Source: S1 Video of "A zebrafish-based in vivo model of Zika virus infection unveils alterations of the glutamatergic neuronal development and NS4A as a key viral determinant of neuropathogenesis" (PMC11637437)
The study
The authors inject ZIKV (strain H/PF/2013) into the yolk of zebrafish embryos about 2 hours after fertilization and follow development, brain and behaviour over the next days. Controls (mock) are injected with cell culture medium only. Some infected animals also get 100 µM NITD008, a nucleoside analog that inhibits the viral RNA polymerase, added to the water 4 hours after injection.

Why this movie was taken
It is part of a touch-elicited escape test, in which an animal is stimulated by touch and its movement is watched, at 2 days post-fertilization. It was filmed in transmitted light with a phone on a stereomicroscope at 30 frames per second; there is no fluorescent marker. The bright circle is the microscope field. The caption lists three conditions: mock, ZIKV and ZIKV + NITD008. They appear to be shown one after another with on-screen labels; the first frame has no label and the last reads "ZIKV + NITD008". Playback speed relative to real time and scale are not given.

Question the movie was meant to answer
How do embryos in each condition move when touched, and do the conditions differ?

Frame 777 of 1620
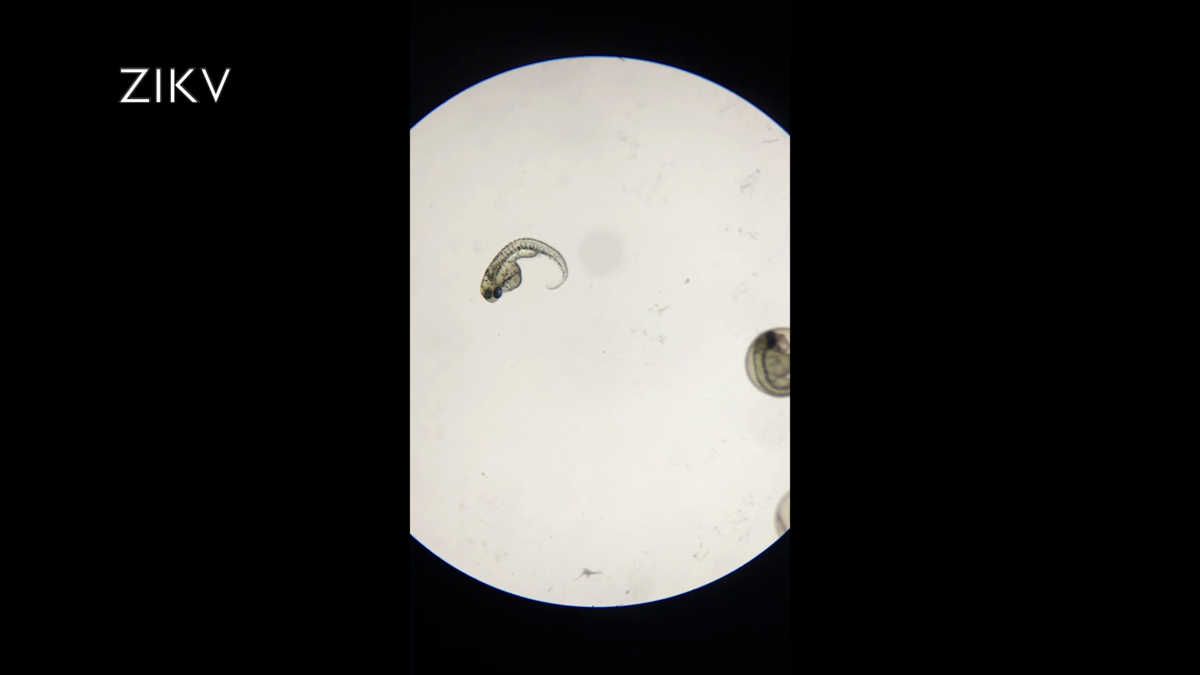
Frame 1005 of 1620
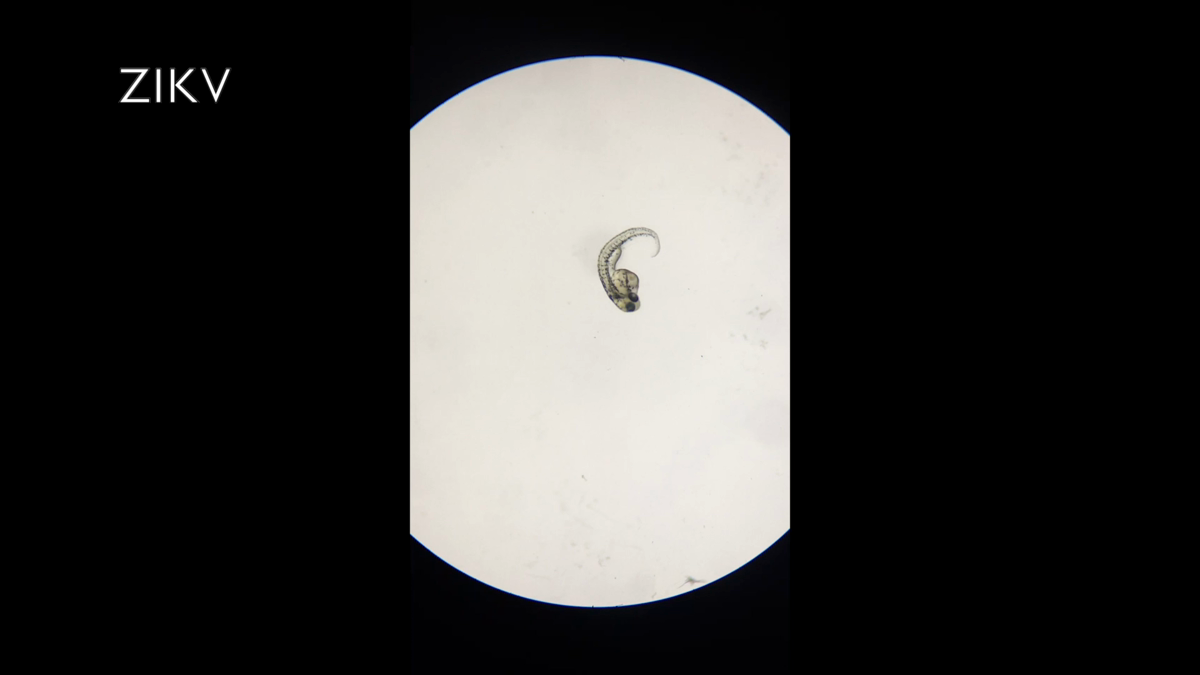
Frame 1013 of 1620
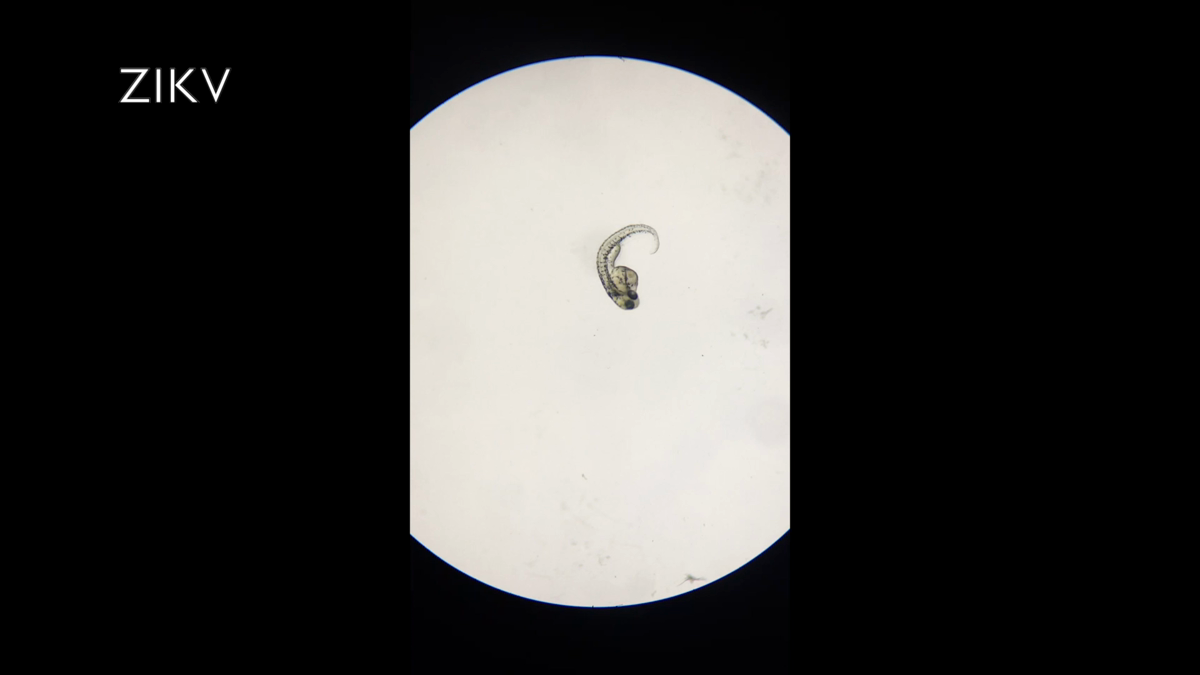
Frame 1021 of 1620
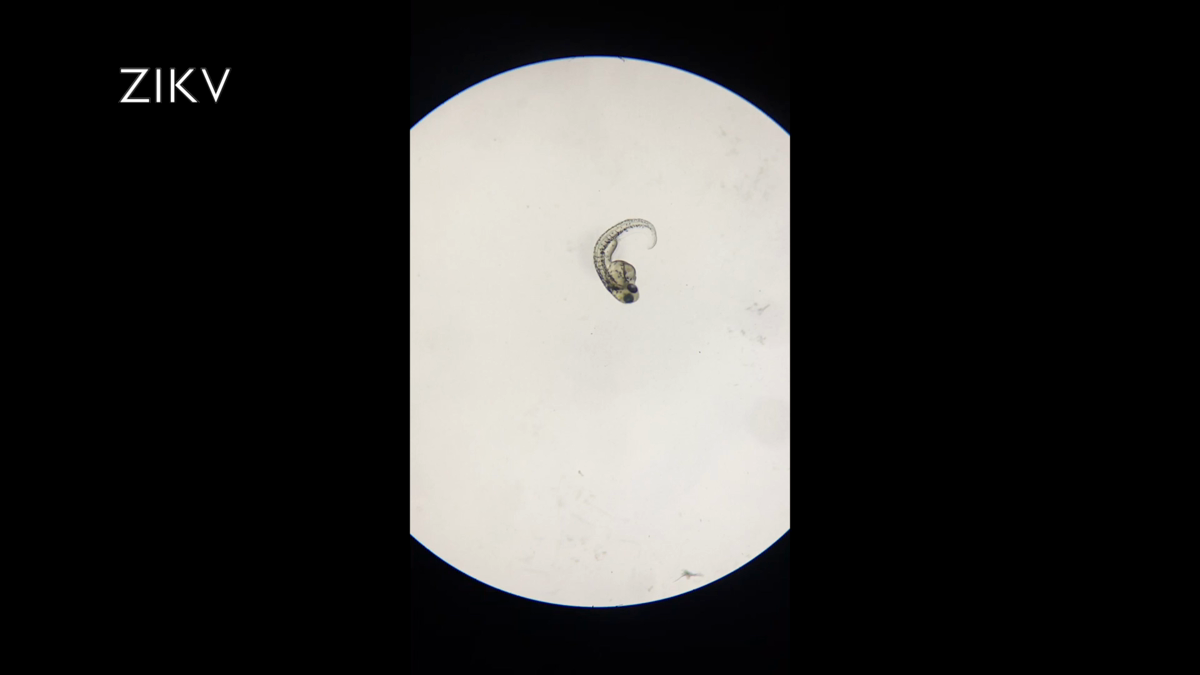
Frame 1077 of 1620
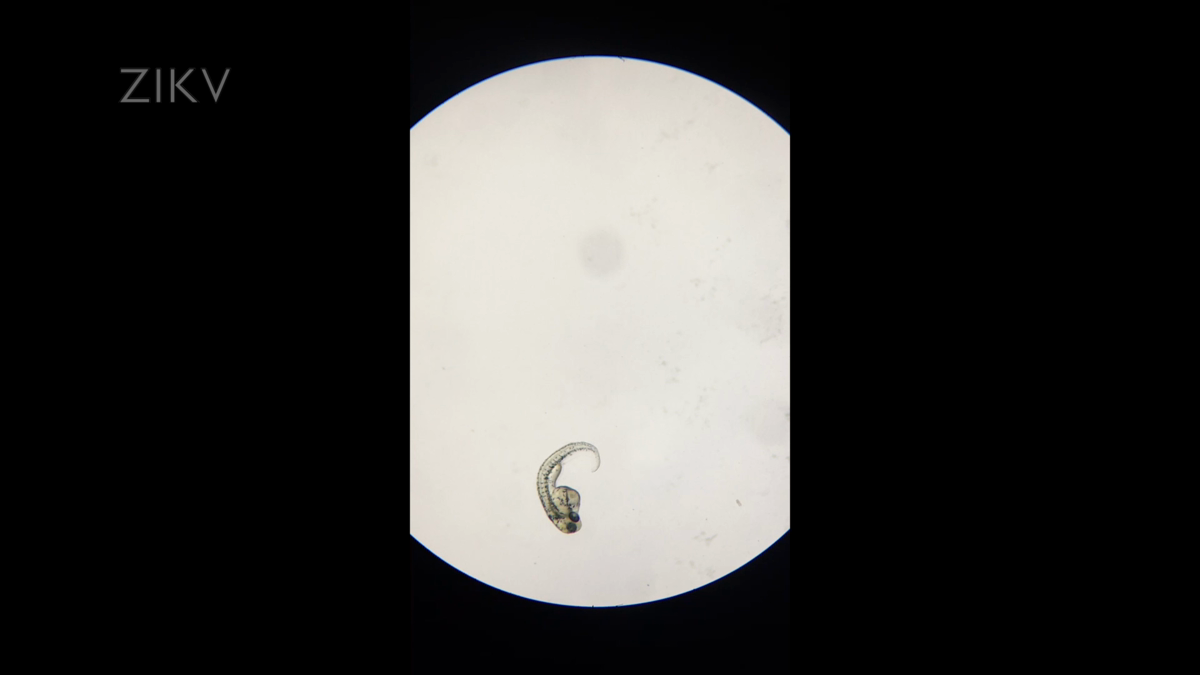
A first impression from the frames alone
The comma-shaped ZIKV embryo appears to rotate toward its belly, so the spin may be pitch rather than a left-right turn. Seen: the yolk lies on the concave side and the trunk is close to side view, although both eyes show, so the view is oblique. The headings before, during and after the spin (878, 924, 970), together with the full turn plus about 60 degrees in the notes, fit a turn toward the concave, yolk side. Established: larval swimming bends are left-right, which in a fish lying on its side would be largely out of the image plane. Inference: steady in-plane rotation would then be a somersault-like pitch set by the ventral curve, and one-sided motor drive would be a poorer explanation than body shape. The notes left shape and one-sided drive as equal options; this geometry could separate them.

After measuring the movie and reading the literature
A curled Zika-infected fish embryo spins belly-first
One Zika-injected zebrafish embryo, curled toward its belly and lying mostly on its side, turned on the spot a little more than once, head-first toward its belly; why is untested, and the one other infected embryo that spun turned left-right instead.

First, what is missing. Whether body shape causes this spin was not tested: tail beats are blurred at ten images per second, there is one camera, and no uninfected belly-curled fish was filmed. It is one spin in one of the two infected embryos that spin, and the other does not support a general shape rule.

What is seen is firm. The comma-shaped infected embryo turns toward its belly. Registration gives twelve of twelve steps the same way, frames 898-934, about 407 degrees; a separate heading from the eyes gives about 412. The yolk stays on the inside of the curve and the head leads toward that side. The animal pivots around its own centre, starts and stops abruptly, and nearby debris does not turn, so a current, the tool or the stage cannot explain it.

The view is mostly from the side but oblique: roughly 30 degrees of roll and similar head yaw, using the other embryo's eye spacing as a ruler. In several spin frames the eye line swings toward more yaw. 'Mainly pitch, with a yaw share' is as far as this goes. The refuting outcomes the movie can address, turning toward the back and a back-up posture, did not occur; one-sided motor output cannot be tested.

The first infected embryo spins about 6.4 turns in yaw, tail bent to the turning side in every spin frame. At rest its tail tip bends away from the yolk. Resting shape alone would not predict that yaw, so one-sided bending is the natural reading there and a live rival for the second embryo.

In S2 none of three curved larvae spins, and visible turns come with the tool; none is plainly belly-curled. S3 shows no spin in a coarse sample. Mock and NITD008-treated animals viewed are straight and leave when touched, so shape and infection are not separated.

The authors report 'abnormal circular swimming patterns' at 2 dpf and body curvature; the passages and figures examined do not give the axis or link the two. The nearest paper opened describes side-floating, curved, circling manganese-treated larvae, explained by long unilateral bends; spinning around the body centre is known in balance mutants. What remains new is the belly-ward direction and mainly pitch axis in one embryo. It is a modest caution that a spin in a curled embryo does not by itself show asymmetric neural drive. Two-view high-speed filming of uninfected fish with a genetic belly-ward curl would decide it.

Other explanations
(1) One-sided or prolonged left-right bending seen obliquely (0.3). For: proposed cause of circling in Mn-treated larvae (PMC4213728); fits embryo 1, whose tail is bent to the turning side in all spin frames although its rest bend differs; the eye line of embryo 2 swings toward more head yaw in spin frames. Against: embryo 2 stays nearer side view, and turns toward the yolk side. (2) Active belly-ward flexion or fin thrust (0.1): no clear change of curl beyond tail blur and foreshortening; untested. (3) Balance-organ defect (0.09 as main cause): circler mutants spin around the body centre (described in PMC2717804), as here; does not by itself predict the belly-ward direction; untested. (4) Passive rotation by tool or current (about 0.01): no tool in view, debris static, abrupt start and stop. (5) Back-up yaw turn misread as a side view: excluded by yolk, yolk extension and trunk outline.

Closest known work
Nearest: PMC4213728 (opened). Mn-treated zebrafish larvae float on their sides, have curved spines and swim in circles, loops and corkscrews; authors attribute circling to long unilateral tail bends and longer motor bursts. Same: side-lying, curved, circling larvae. Left as new: only that the turn of one belly-curled embryo is belly-ward and mainly pitch. PMC2717804 (opened): contrasts looping with circler mutants that spin around their body centre. Same: in-place spin is a known class; differs: visual or vestibular cause. PMC9100881 (opened): ZIKV-injected zebrafish with malformation and altered locomotion; no spin axis in the passages read. PMC9514119 (abstract only): circular swimming in seizures. Ten searches of titles and abstracts returned no belly-ward pitch spin set by ventral curl.

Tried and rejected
The idea that resting shape sets the spin axis in both embryos: withdrawn, because embryo 1 bends away from the yolk at rest yet yawed. Gliding around its own arc: rejected, because rotation centre is near the centroid, not the arc centre. Touch as trigger: not shown; no tool in view at the spin, and shadows and jolts near 871-874 precede it by about 0.8 s. Phase correlation of the background was locked by the fixed field edge; replaced by debris cross-correlation. Eye separation as a tail-beat signal: not used as proof; detection picked pigment in 910-916 and mispicked 901, and a check was void because the black border was counted. First crops missed the embryo.

